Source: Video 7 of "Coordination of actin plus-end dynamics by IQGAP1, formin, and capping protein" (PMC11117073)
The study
The authors use purified proteins and multicolour TIRF microscopy to test how the scaffold protein IQGAP1 acts at actin filament plus ends, alone and with the formin mDia1 and capping protein (CP). mDia1 and CP bound together at one plus end are called a "decision complex" (DC).

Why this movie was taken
It images all four proteins at once, in vitro (no cells). Left panel: mDia1(ΔDAD) and CP, labelled DC. Right panel: the same plus IQGAP1. Rows, top to bottom: merge; actin seeds (purple, DyLight 405 label, stabilised with Alexa 405 phalloidin); mDia1(ΔDAD), a formin construct that keeps its IQGAP1-binding site (pink, SNAP-549); CP (yellow, SNAP-649); IQGAP1 (green, SNAP-488). SNAP-tagged proteins are at 10 nM each. Free actin monomers were washed out. Authors' arrows: purple, free plus end; pink, mDia1; yellow, CP; green, IQGAP1; orange, DC; turquoise, DC with IQGAP1. The methods give one frame every 3.2 s; the printed clock runs from 3 to 250 s. Scale bar 2 µm.

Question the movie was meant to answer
How do mDia1 and CP behave over time at filament plus ends, with and without IQGAP1?

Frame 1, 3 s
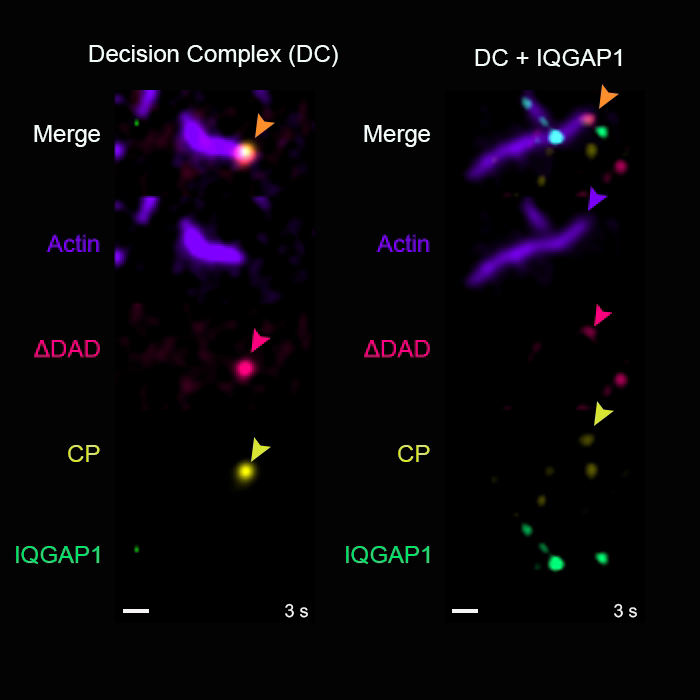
Two antagonists share the plus end of an actin filament, the end where subunits add fastest. mDia1 is a dimeric formin whose FH2 domains encircle the end and normally track it while promoting growth, whereas heterodimeric CP caps the end and stops growth. Other work shows that both can bind at once in a decision complex, where each weakens the other's hold until one leaves (PMC4660045, PMC4660058). IQGAP1, a scaffold that binds filament sides and plus ends and can contact mDia1, may change how that contest resolves. With free monomers washed out and the seeds phalloidin-stabilised, the seeds should barely change length, so the readout is how long each protein stays bound.

Without IQGAP1, a decision complex already occupies one seed's end, where strong mDia1 and CP signals coincide. In the IQGAP1 reaction, the marked end also carries both proteins, though more faintly; separate display scaling could explain that, so I would not infer fewer molecules. IQGAP1 is bound along the filaments, most strongly on the main filament within about 1 µm of where a second filament meets it, perhaps as a side-bound cluster. Its nearest spot lies over a micrometre beyond the marked end, so this complex has not visibly engaged IQGAP1 yet. Other mDia1 and CP spots lie off the filaments, probably stuck to the surface.

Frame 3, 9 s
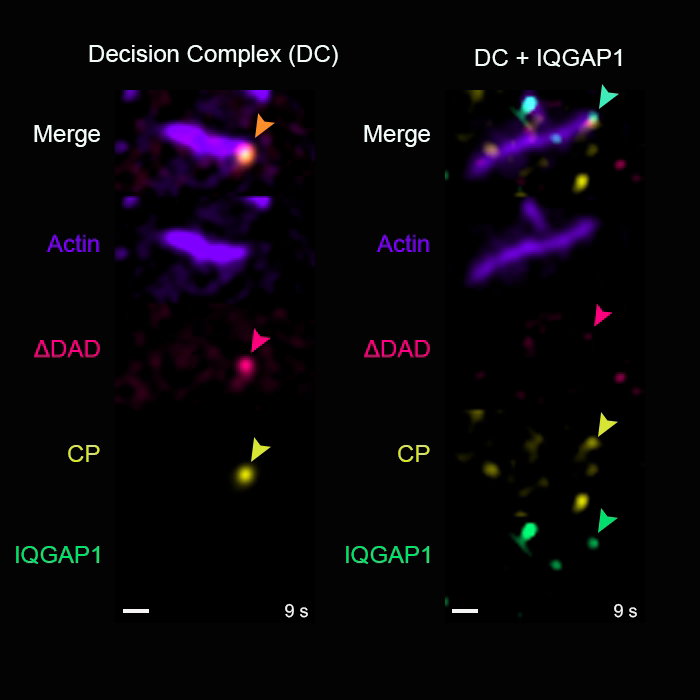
IQGAP1 has joined the marked plus end, so this complex now has a third partner. By 6 s an IQGAP1 spot sits at the tip beside CP, and it is still there at 9 s. IQGAP1 may have arrived from solution or from the nearby off-filament spot, which fades over the same interval; the frames cannot tell which. mDia1 is barely detectable at the tip as IQGAP1 arrives, and only a trace remains at 9 s. IQGAP1 may be loosening the formin's grip, but surface-bound mDia1 nearby dims to about half over the same frames, so reduced detection contributes and I would not call mDia1 gone. IQGAP1 weakens on the main filament near the junction and strengthens on the side filament, suggesting that its side binding is also exchanging.

Without IQGAP1, mDia1 and CP stay together at the tip. That seed's far end swings while the occupied end holds nearly still, so the filament is probably tethered near its plus end.

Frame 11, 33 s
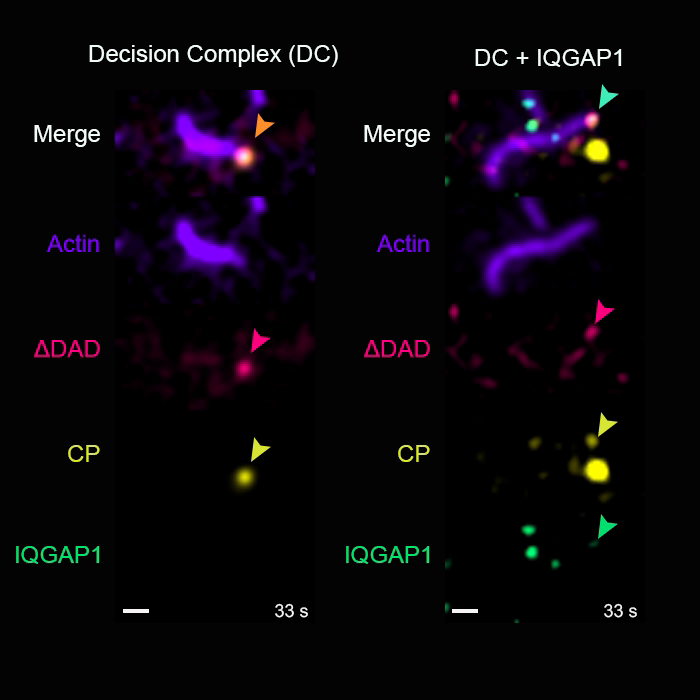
The decision complex meeting IQGAP1 has not resolved: CP and mDia1 are both at the tip at 33 s, while IQGAP1 has faded to a trace. IQGAP1 is not simply declining. It drops out of view at the tip for one frame at 15 s, when the authors mark a bare DC, is back at 18 s, is strong again at 24 s, and only then fades by 33 s. It stays bright near the junction at 15 s, so poor focus does not explain the gap; brief unbinding with rebinding or blinking could. mDia1 is nearly undetectable at 12 s, returns by 15 s, is strong at 21 to 24 s, then dims and partly recovers, strongest while IQGAP1 is also at the tip. My suggestion that IQGAP1 was loosening the formin's grip is therefore unsupported so far. The same dimer may have stayed and flickered, or another may have bound from solution. CP flickers too but keeps reappearing at the tip. The very bright CP body that turns up at different places from 24 s is probably a passing aggregate, not CP joining the end.

Without IQGAP1, mDia1 and CP remain together. They separate by about 1 µm at 18 s but close up by 21 s, so this probably reflects tip motion between channel exposures, not dissociation.

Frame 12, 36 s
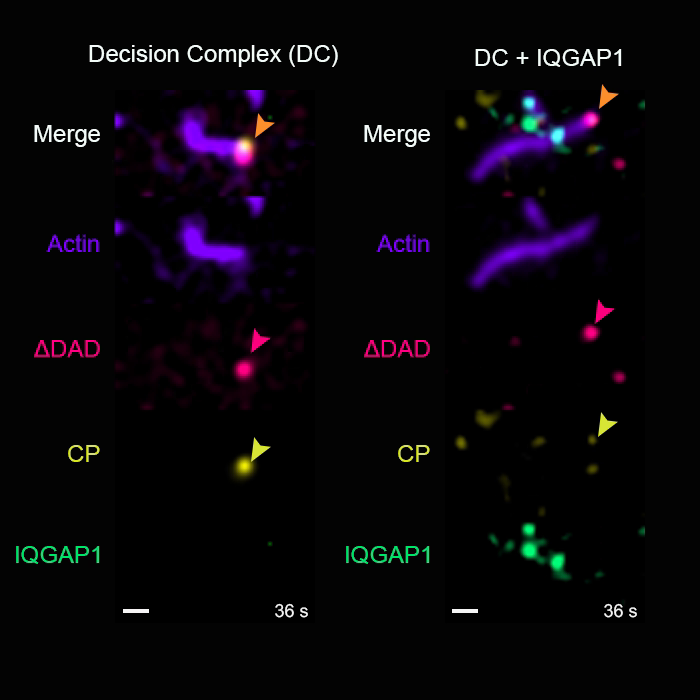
IQGAP1 is missing from the marked plus end at 36 s, while mDia1 is strong there and CP is still present but faint; the authors' marker likewise changes back to a DC. IQGAP1 may have let go before the decision complex resolved, about 30 s after first arriving. However, its tip signal also vanished at 15 s and returned one frame later, so a single missing frame cannot establish release. IQGAP1 elsewhere is brighter than at 33 s, especially near the junction, so poor focus is an unlikely explanation, although blinking could still hide it. The order matters: IQGAP1's visit did not immediately expel either partner. CP's dimness could be early loss or flicker. The bright CP body has vanished, supporting a passing aggregate. The seed's far end has straightened while its plus end holds still.

Without IQGAP1, CP has moved with the actin tip, while mDia1 appears about 0.8 µm behind. Tip motion between exposures probably explains this, but mDia1 detaching and sticking nearby cannot be excluded from one frame.

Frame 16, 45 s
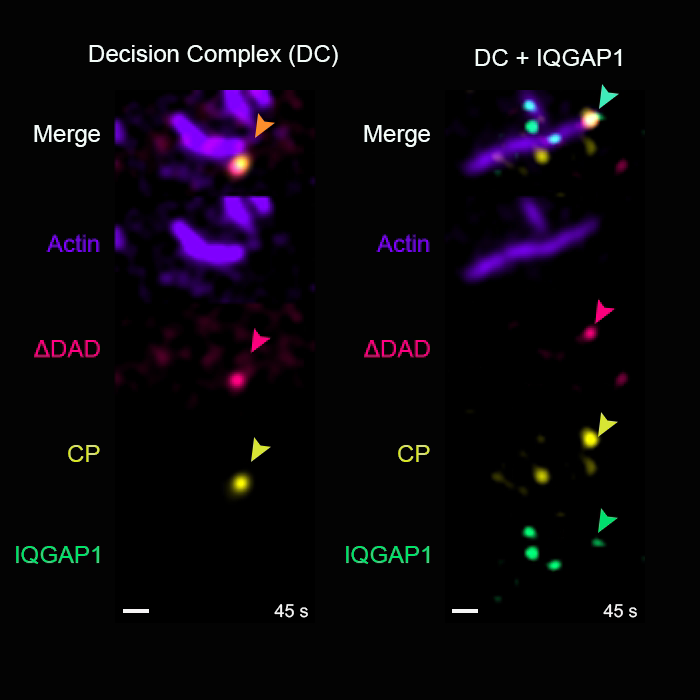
The marked plus end in the IQGAP1 reaction again carries mDia1, CP and IQGAP1, and none of these three has clearly won. IQGAP1's signal returns at 39 s, near background, and is a clearer spot at the tip by 45 s. Its absence at 36 s thus lasted one frame, like that at 15 s: IQGAP1 may have blinked, or left and rebound within seconds. mDia1 halves at 42 s but is strong again in the next frame and stays bright, while CP goes from faint and smeared to bright. The end may now be more firmly capped, but stray CP nearby flickers just as widely, so I would not infer that CP is displacing mDia1.

Without IQGAP1, the decision complex endures. mDia1 closes part of the gap to CP at 39 s, to about 0.5 µm, then vanishes for one frame at 42 s, probably a blink. At 45 s both lie over a micrometre from the imaged actin tip; their shared shift suggests they are still riding one moving end.

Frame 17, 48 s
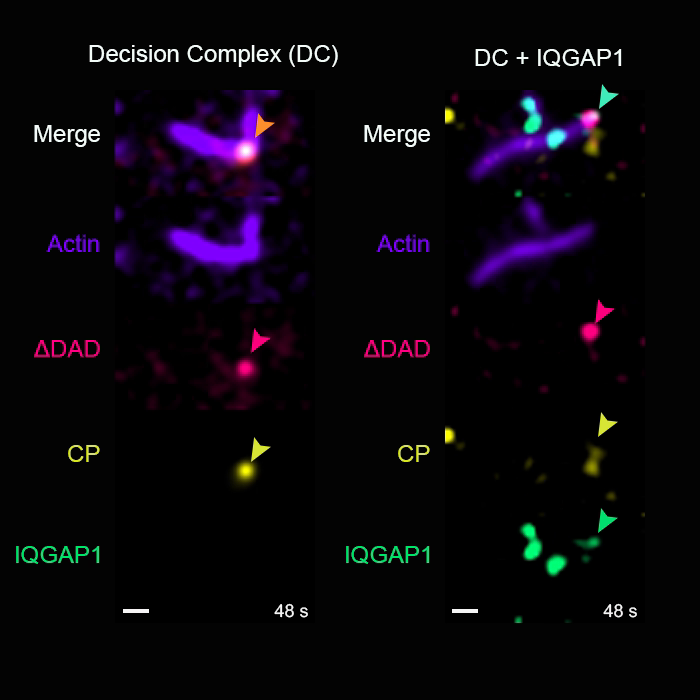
CP has dropped out of view at the marked plus end in the IQGAP1 reaction, while mDia1 is brighter there and IQGAP1 remains as a weak, stretched spot. If CP has really left, the formin has kept the end with IQGAP1 alongside. One frame cannot establish that, because CP has faded and returned before, and the authors still mark a DC with IQGAP1. The remaining CP smear begins about 1 µm from the tip and overlaps the off-filament CP seen at 45 s, so it is probably stray protein, though CP just leaving the tip could contribute. IQGAP1 also brightens along the filaments, so its tip signal need not mean tighter binding.

Without IQGAP1, mDia1 and CP return together to the actin tip, supporting a shared ride on a moving end. A neighbouring filament now appears to meet that end. With monomers washed out, the new corner is probably overlap, not growth.

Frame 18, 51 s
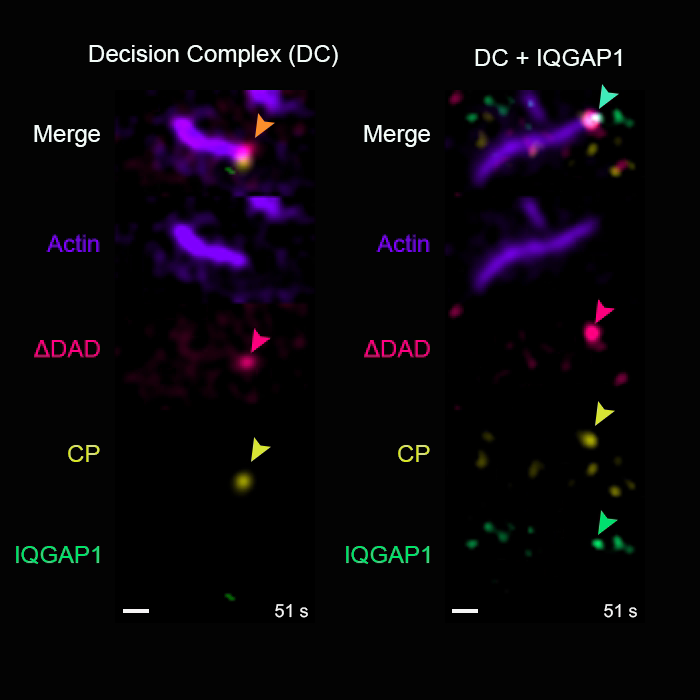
CP is back at the marked plus end in the IQGAP1 reaction, where it coincides with strong mDia1 beside a now compact IQGAP1 spot, so the formin had not won the end. CP's absence lasted one frame, which fits a blink better than displacement, although one CP leaving and another binding within seconds would look the same. IQGAP1's strong signals along both filaments have dropped to faint specks while its tip spot persists. Those patches were therefore probably loosely or briefly attached, and the tip signal is not simply following side binding.

Without IQGAP1, mDia1 sits at the actin tip while a dimmer CP lies about 1 µm from it. Earlier separations closed again, so motion between exposures remains likelier than dissociation. The neighbouring filament has separated, supporting overlap rather than growth. A speck in this reaction's IQGAP1 channel, with no IQGAP1 added, warns against trusting isolated faint spots.

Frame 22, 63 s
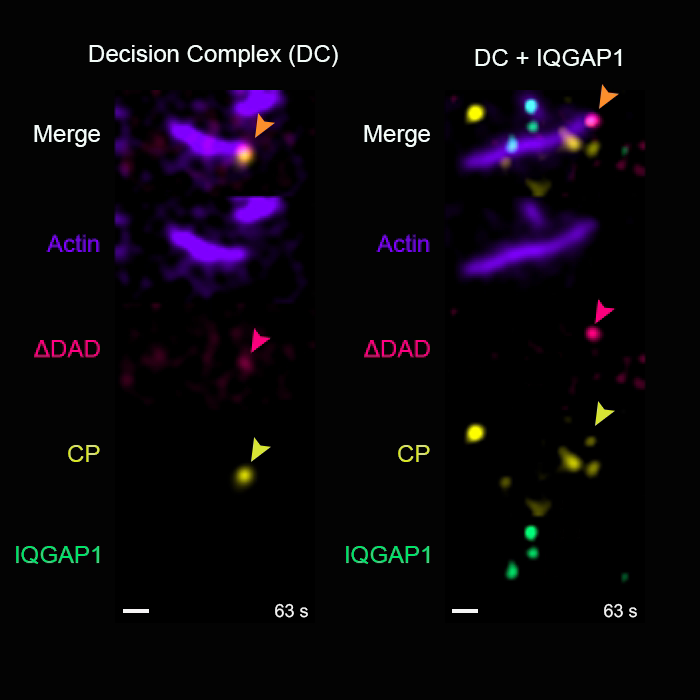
IQGAP1 is again missing from the marked plus end at 63 s, leaving mDia1 and CP as a bare decision complex, as the authors' marker now shows. IQGAP1 sat there at 54 s, faded almost to nothing at 57 s and was back at 60 s, so this loss could be another blink or a quick unbinding and rebinding. Poor focus is unlikely, because IQGAP1 is strong at 63 s on the side filament and near the junction. Its repeated return to that region suggests favoured side-binding sites or long-bound molecules that flicker. mDia1 remains strong throughout, while CP persists only faintly at the tip. The formin may be the firmer partner now, but unequal labelling or bleaching could look the same, and CP has not clearly left. The bright CP bodies elsewhere do not join the end.

Without IQGAP1, mDia1 and CP reunite by 54 s, again supporting tip motion. mDia1 dims sharply at 63 s beside persistent CP; one frame cannot separate a blink from dissociation.

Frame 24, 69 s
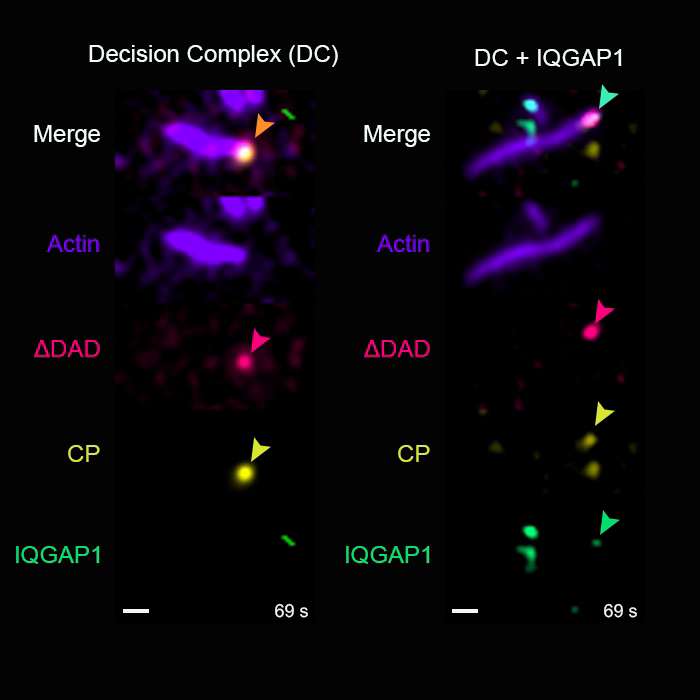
IQGAP1 is back on the marked plus end, and its renewed visit has still not broken up the decision complex. It appears as a strong tip spot at 66 s, then shrinks to a faint speck by 69 s. This could be a brief rebinding or the flicker of one bound molecule, since the gap at 63 s lasted a single frame. mDia1 stays strong throughout. CP nearly fades out at 66 s and recovers by 69 s, but the off-filament CP beside it dims and recovers in step, so the dip is probably an imaging effect rather than loosening by IQGAP1. That also weakens my hint that the formin was becoming the firmer partner. Along the actin, IQGAP1 persists on the side filament, but a patch seen at 63 s on the main filament, beyond the junction from the plus end, is gone by 66 s, consistent with side-binding exchange or blinking.

Without IQGAP1, mDia1 is bright beside CP again from 66 s, so its dimming at 63 s was probably a blink, and this decision complex endures.

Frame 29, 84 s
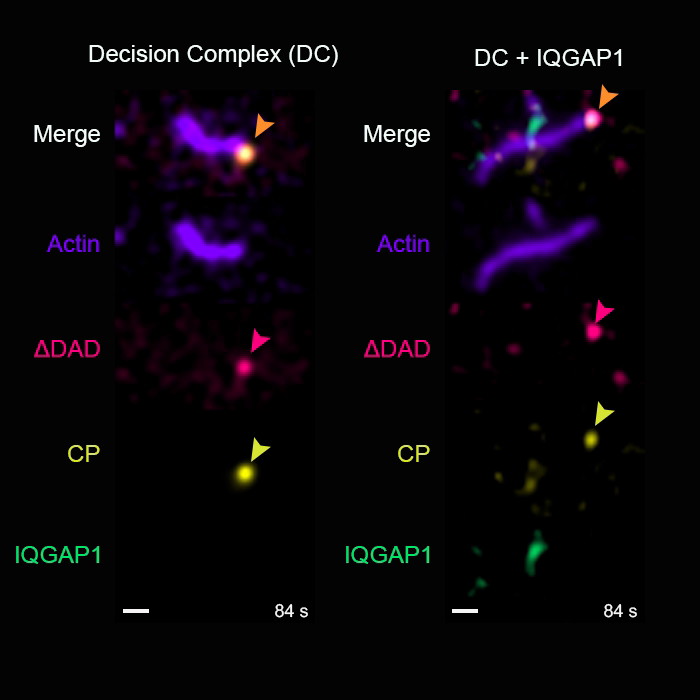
IQGAP1 has probably left the marked plus end, and mDia1 and CP remain there together. IQGAP1 peaks at the tip at 72 s, weakens, then is absent at both 81 and 84 s while it stays strong near the filament junction. Poor focus therefore cannot easily explain the loss, and two missing frames favour unbinding more than the earlier one-frame gaps did, though a longer dark state or bleaching remains possible. mDia1 stays strong throughout. CP flickers but is a clear spot at the tip at 84 s, after the stray CP beside it has gone, so the tip signal is not just spillover from that neighbour. Repeated IQGAP1 visits have thus not been enough to resolve this complex so far.

Without IQGAP1, mDia1 and CP also stay together; their slight offset at 81 s closes by 84 s. Both seeds bend at their free far ends while their occupied ends hold nearly still, consistent with tethering near the plus end rather than a length change.

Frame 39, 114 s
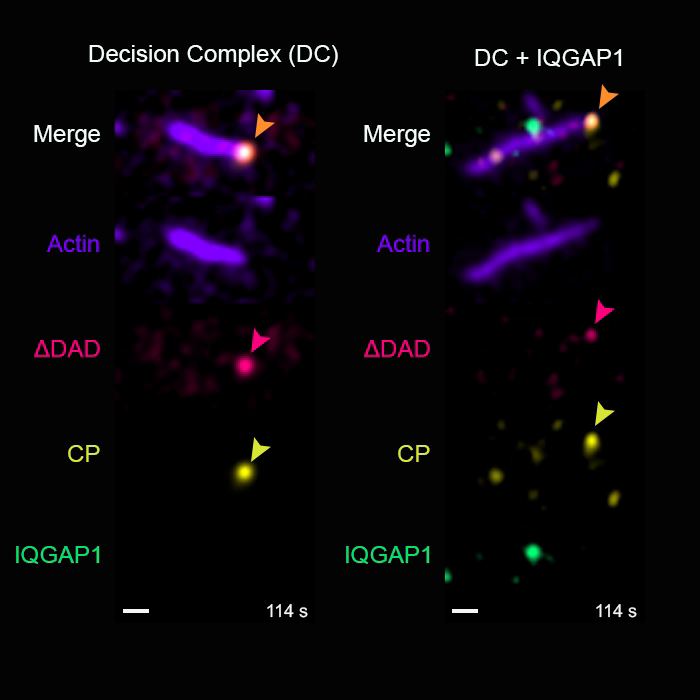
IQGAP1 has left the marked plus end for far longer than before, while mDia1 and CP still share it. No distinct IQGAP1 spot sits on the tip from 87 to 114 s, although IQGAP1 is bright near the filament's far end at 90 s and in a compact spot by the junction at 102, 111 and 114 s. That strengthens the case for unbinding over blinking, though bleaching of that one molecule remains possible. The authors do mark IQGAP1 with the complex at 111 s, where a weak, one-frame speck lies about 0.7 µm from CP. Specks that faint also appear away from the filaments, so it may be a fleeting visit or chance.

mDia1 is strong at 90 s, falls to about a quarter by 96 s, recovers to roughly half by 102 s, dips again at 105 s and is moderate from 108 to 114 s. Surface-bound mDia1 is at its brightest at 96 s, so poor focus does not explain that dip. One fluorophore of the dimer may have blinked; early loosening is possible but unproven. CP persists and is bright at 114 s, but it has not displaced the formin.

Without IQGAP1, CP is steady and mDia1 dims at 105 s but recovers, so that complex also endures.

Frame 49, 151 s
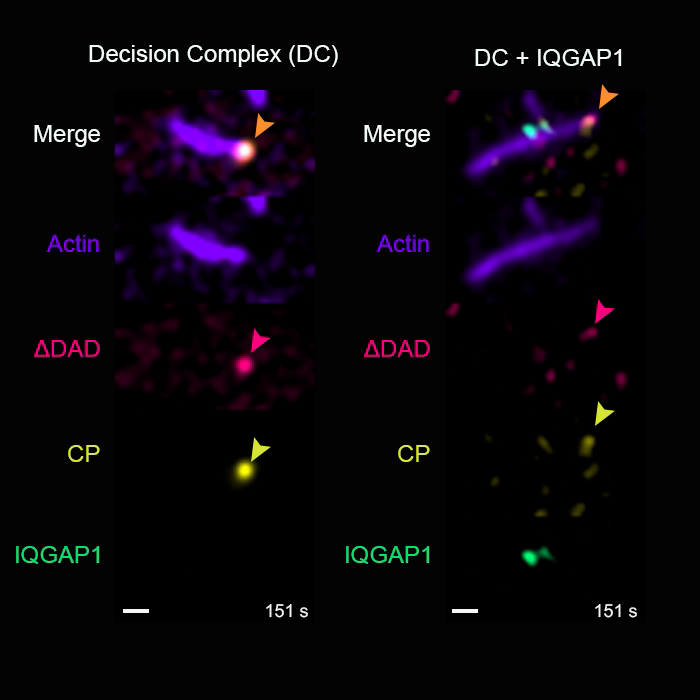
MDia1 and CP still share the marked plus end in the IQGAP1 reaction, but mDia1's signal swings on and off almost frame by frame. It is strong at 120 s, barely there at 123 s, strong at 126 s, missing at 129 s and only a trace at 132 s, strong again at 135 to 138 s, and weak at 141 and 151 s. CP stays detectable throughout, so if mDia1 did leave, CP held the end until a formin rebound. At the 10 nM used, published rates put mDia1 binding to a capped end at roughly a minute (PMC4660058), so full recovery within 3 to 6 s fits a retained, blinking dimer better. Surface-bound mDia1 also dims at 123 and 129 s, so detection contributes, but it is visible at 132 s while the tip is only a trace. The full recovery argues against bleaching of one retained dimer.

IQGAP1 is not seen at this tip, yet it repeatedly reappears near the junction and is strong there at 138 and 151 s. That fits a favoured site beside the filaments. Its earlier tip visits have not visibly committed the end to either partner.

Without IQGAP1, CP vanishes for one frame at 117 s beside strong mDia1 and is back at full strength at 120 s, which fits a blink. mDia1 shows only small dips, so that complex endures.

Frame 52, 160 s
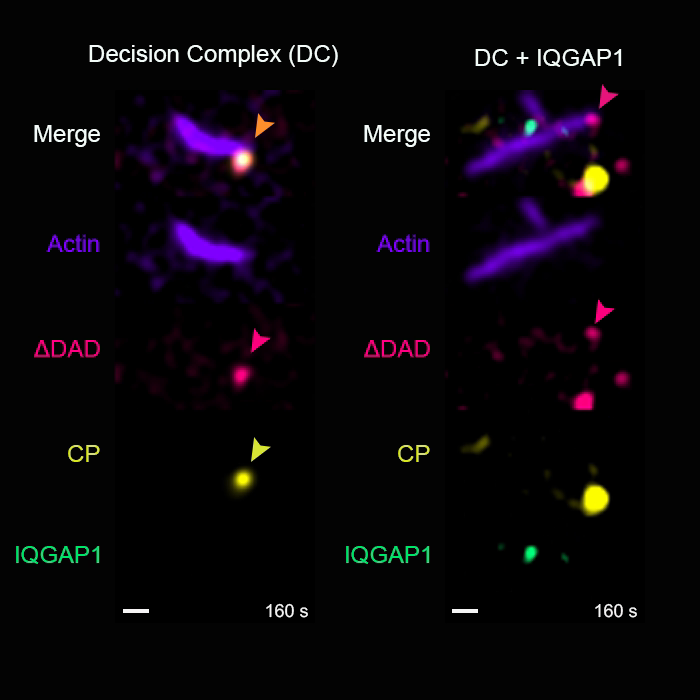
The decision complex in the IQGAP1 reaction has probably resolved in the formin's favour: CP appears to have left and mDia1 kept the plus end. CP is a compact tip spot at 154 s but missing at 157 and 160 s, while mDia1 is faint at 157 s and clearer at 160 s; the authors' marker changes to mDia1 alone. Other weak CP spots remain visible, so lost sensitivity is not the obvious cause, but two frames cannot exclude a long blink or bleaching. A capper normally holds a plus end for many minutes, so a bound formin weakening its grip is a likely reason for release.

IQGAP1 was not visible at this tip when CP went, so any direct role in the release is unproven. The large body carrying both CP and mDia1 signal is probably a passing aggregate, over 4 µm from the tip. IQGAP1 is back near the junction at 160 s.

Without IQGAP1, mDia1 and CP shift together and remain bound.

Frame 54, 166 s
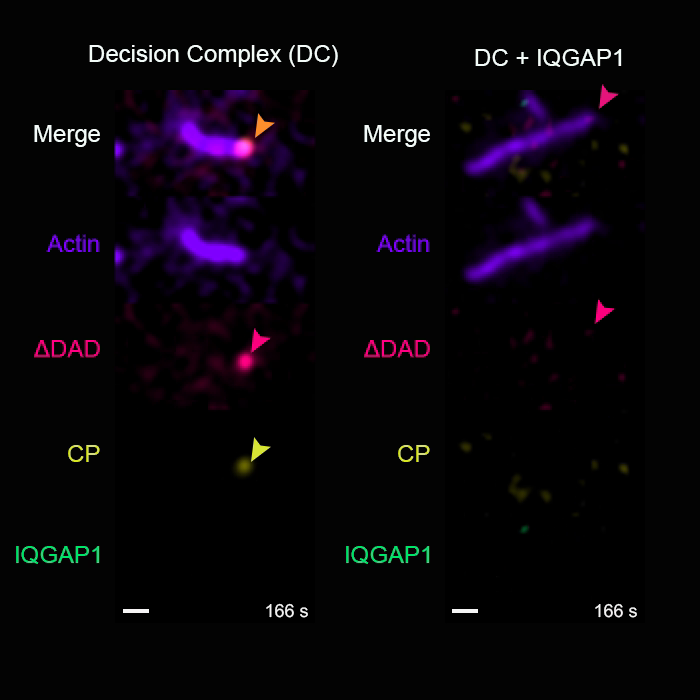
CP's departure from the marked plus end looks more secure, and mDia1 probably still holds it, though its signal is now very weak. CP has been missing from the tip since 157 s, four consecutive frames, much longer than its earlier one-frame gaps. Other CP spots stay visible off the filament, so unbinding is now likelier than a blink, although bleaching remains possible. With monomers washed out, filament growth cannot confirm that the end is uncapped.

mDia1 dims at 163 s and is only a trace at 166 s. Surface-bound mDia1 nearby fades too, and this tip has recovered from similar dips, so I would not call the formin gone. IQGAP1 is absent from the tip and reduced to faint specks around the junction and side filament. The large body has vanished, supporting a passing aggregate.

Without IQGAP1, mDia1 and CP move together with the plus end. CP dims sharply at 166 s beside steady mDia1; it may be blinking or bleaching, but it is still bound.

